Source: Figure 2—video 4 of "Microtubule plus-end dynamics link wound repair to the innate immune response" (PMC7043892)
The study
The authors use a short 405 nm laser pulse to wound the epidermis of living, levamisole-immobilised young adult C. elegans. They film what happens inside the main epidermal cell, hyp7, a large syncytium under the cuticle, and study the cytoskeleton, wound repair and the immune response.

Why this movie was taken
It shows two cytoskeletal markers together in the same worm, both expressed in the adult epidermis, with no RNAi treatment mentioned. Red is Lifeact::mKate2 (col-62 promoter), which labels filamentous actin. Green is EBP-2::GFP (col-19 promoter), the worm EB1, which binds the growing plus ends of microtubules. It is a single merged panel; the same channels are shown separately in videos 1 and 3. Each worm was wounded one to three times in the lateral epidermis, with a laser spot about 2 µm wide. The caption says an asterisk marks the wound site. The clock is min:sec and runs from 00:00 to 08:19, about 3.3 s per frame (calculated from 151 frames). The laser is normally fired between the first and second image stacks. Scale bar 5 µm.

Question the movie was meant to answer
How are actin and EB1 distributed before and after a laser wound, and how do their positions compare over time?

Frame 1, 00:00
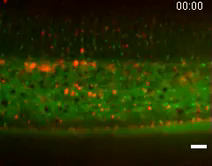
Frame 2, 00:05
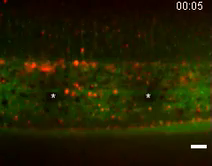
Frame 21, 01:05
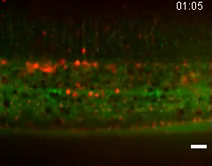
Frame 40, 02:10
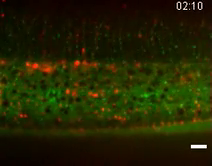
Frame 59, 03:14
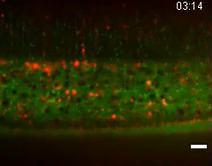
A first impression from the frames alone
Remote EBP-2 puncta vanish after wounding and return within about two minutes. Frames show: small EBP-2 puncta are plentiful over the muscle at 00:00, nearly absent from 00:05 to about 01:05, and plentiful again by 01:40-01:54. Fixed lines and Lifeact spots in the same band stay visible, which argues against a focus change. Earlier notes measured movement of about 0.15-0.2 µm/s in the returning puncta. Inference: a wound may send a fast, reversible stop signal for plus-end growth through the shared hyp7 cytoplasm, or release EBP-2 from ends. Calcium, ionic or osmotic change, or a direct 405 nm effect could cause it. The background describes only local recruitment.

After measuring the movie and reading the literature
Microtubule growth dots vanish briefly after wounding
In one worm, almost all the moving dots that mark growing microtubule tips disappeared from the imaged part of the skin within about 10 seconds of two laser wounds and came back over about one and a half to two minutes, but a second wounded worm did not show this.

Skin cells of the adult worm share one giant cytoplasm, hyp7, in which EBP-2::GFP marks growing microtubule tips as moving dots. The first reader saw these dots vanish over muscle after two laser wounds and return within two minutes.

The missing tests come first. No sham pulse, needle wound, calcium recording or microtubule marker exists for this worm, so cause and mechanism are untested. Repetition was tested, and it failed: 0 of 2 independent EBP-2 movies clearly repeat the loss. Video 5 speaks against it, with 17 spots before and 16-24 over the next five acquisitions; video 6 cannot be read, since red changes as well. Video 3 is the same worm. Figure 2C, a different wound, appears to have few dots at 00:15, but that is one uncounted image.

In the one worm, the event is real. Moving dots in the muscle band fell from 50 to 2 by the 00:10 frame, averaged 1.8 until 50 s and returned to about 53, with half-recovery at 83 s. What remained was nearly frozen: correlation over three frames rose to 0.9, then fell to 0.4-0.5. The merged movie dips less steeply.

Focus was the strongest objection, because sharpness dips by 10% on the same schedule. I tested it. Fixed lines in the same band kept their contrast (0.92 before, 0.93-1.01 in the trough), and blurring later frames to the measured sharpness still leaves 44 of 55 dots. Halving brightness costs none. Focus and bleaching are therefore unlikely.

The first reader's distance needs correcting: the band is about 5-20 µm from the wounds. Loss in the lateral epidermis is suggestive only, and recovery shows no outward wave.

The most likely reading is a brief stop of tip growth, or release of EBP-2 from tips, set off by injury (about 60%), with a direct light effect next (about 25%). Calcium spreads tens of micrometres within 4 s of such wounds, but video 5 would be expected to have that calcium too. A tubulin movie of another worm keeps its network outside the wound, and so does Figure 3D, which weakly favours a pause over wholesale collapse.

The passages and figures read report local accumulation, slowing, direction and ring closure, not comet number over time after wounding. The kind of event is known: axotomy sharply reduces EBP-2 comets within 50 s, and epidermal wounds depolymerise microtubules locally. What is left as new is a reversible loss beyond the wound in epidermis, in one worm. No description of it turned up in the searches.

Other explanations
1) Direct 405 nm light or heat effect (about 25%). For: immediate onset, two sites, and no loss in the confocal wound of video 5; laser powers were 7.3, 1-2 and 3 mW on the three systems, though the system used for this movie is not identified. Against: puncta 5-20 µm from spots about 2 µm wide are lost. Untested.

2) General mechanical stress or anaesthetic sensitivity (about 10%, overlaps with injury). Chuang et al. report EBP-2::GFP dynamics inhibited by anaesthetics, and GFP::DAPK-1 dynamics blocked at once by physical stress. Untested.

3) Focus change (about 3%). For: sharpness dips about 10% on the same schedule. Against: fixed lines unchanged, and matching blur would leave about 80% of puncta.

4) Photobleaching (about 1%). For: immediate green fall of about 30%. Against: dimming test, and puncta return without brightness returning.

5) Compression (about 1%). Frame 1 is cleaner, but later frames at similar brightness carry full counts.

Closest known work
Nearest: PMC4596636 (Chen et al. 2015, passages opened). Laser axotomy in C. elegans dramatically reduces axonal EBP-2::GFP comets within 50 s, dependent on EFA-6. Same marker, same fast loss after injury. Left as new: epidermis instead of axon, and return within about 2 min, in one worm.

PMC7044169 (passages opened): epidermal wounding causes rapid local microtubule depolymerisation and mitochondrial fragmentation within 50-70 µm. Same tissue; microtubule loss is called local; no EBP-2 result in the passages read.

PMC5053806 (passages opened): an epidermal col-19p EBP-2::GFP reporter in adults; dynamics inhibited by anaesthetics. No comet count after wounding in the passages read.

PMC7043892 (source): local recruitment and local slowing only.

PMC9005196 and PMC4892358: seen in search results, not opened.

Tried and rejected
Results against the reading: video 5 shows no loss; video 6 is not interpretable; sharpness dips on the same schedule as the puncta, later shown too small to matter; lateral recovery is incomplete and its frame 1 control is poor; the merge keeps about 30-45% of spots in the trough, probably because fixed lines are counted there; fixed-line contrast also rises to about 1.2 by 150-185 s in one template, so that measure is not flat outside the trough; no outward wave.

Methods dropped: low-threshold counts on video 3, dominated by fixed lines; first crops of video 6, which included white margin.

Other movies: the TBB-2 movie, Figure 3-video 1, keeps its network outside the wound at 00:15-01:30, in another worm and a small field. DNC-2 (Figure 4-video 1) is dominated by fixed spots; comets could not be counted by eye.

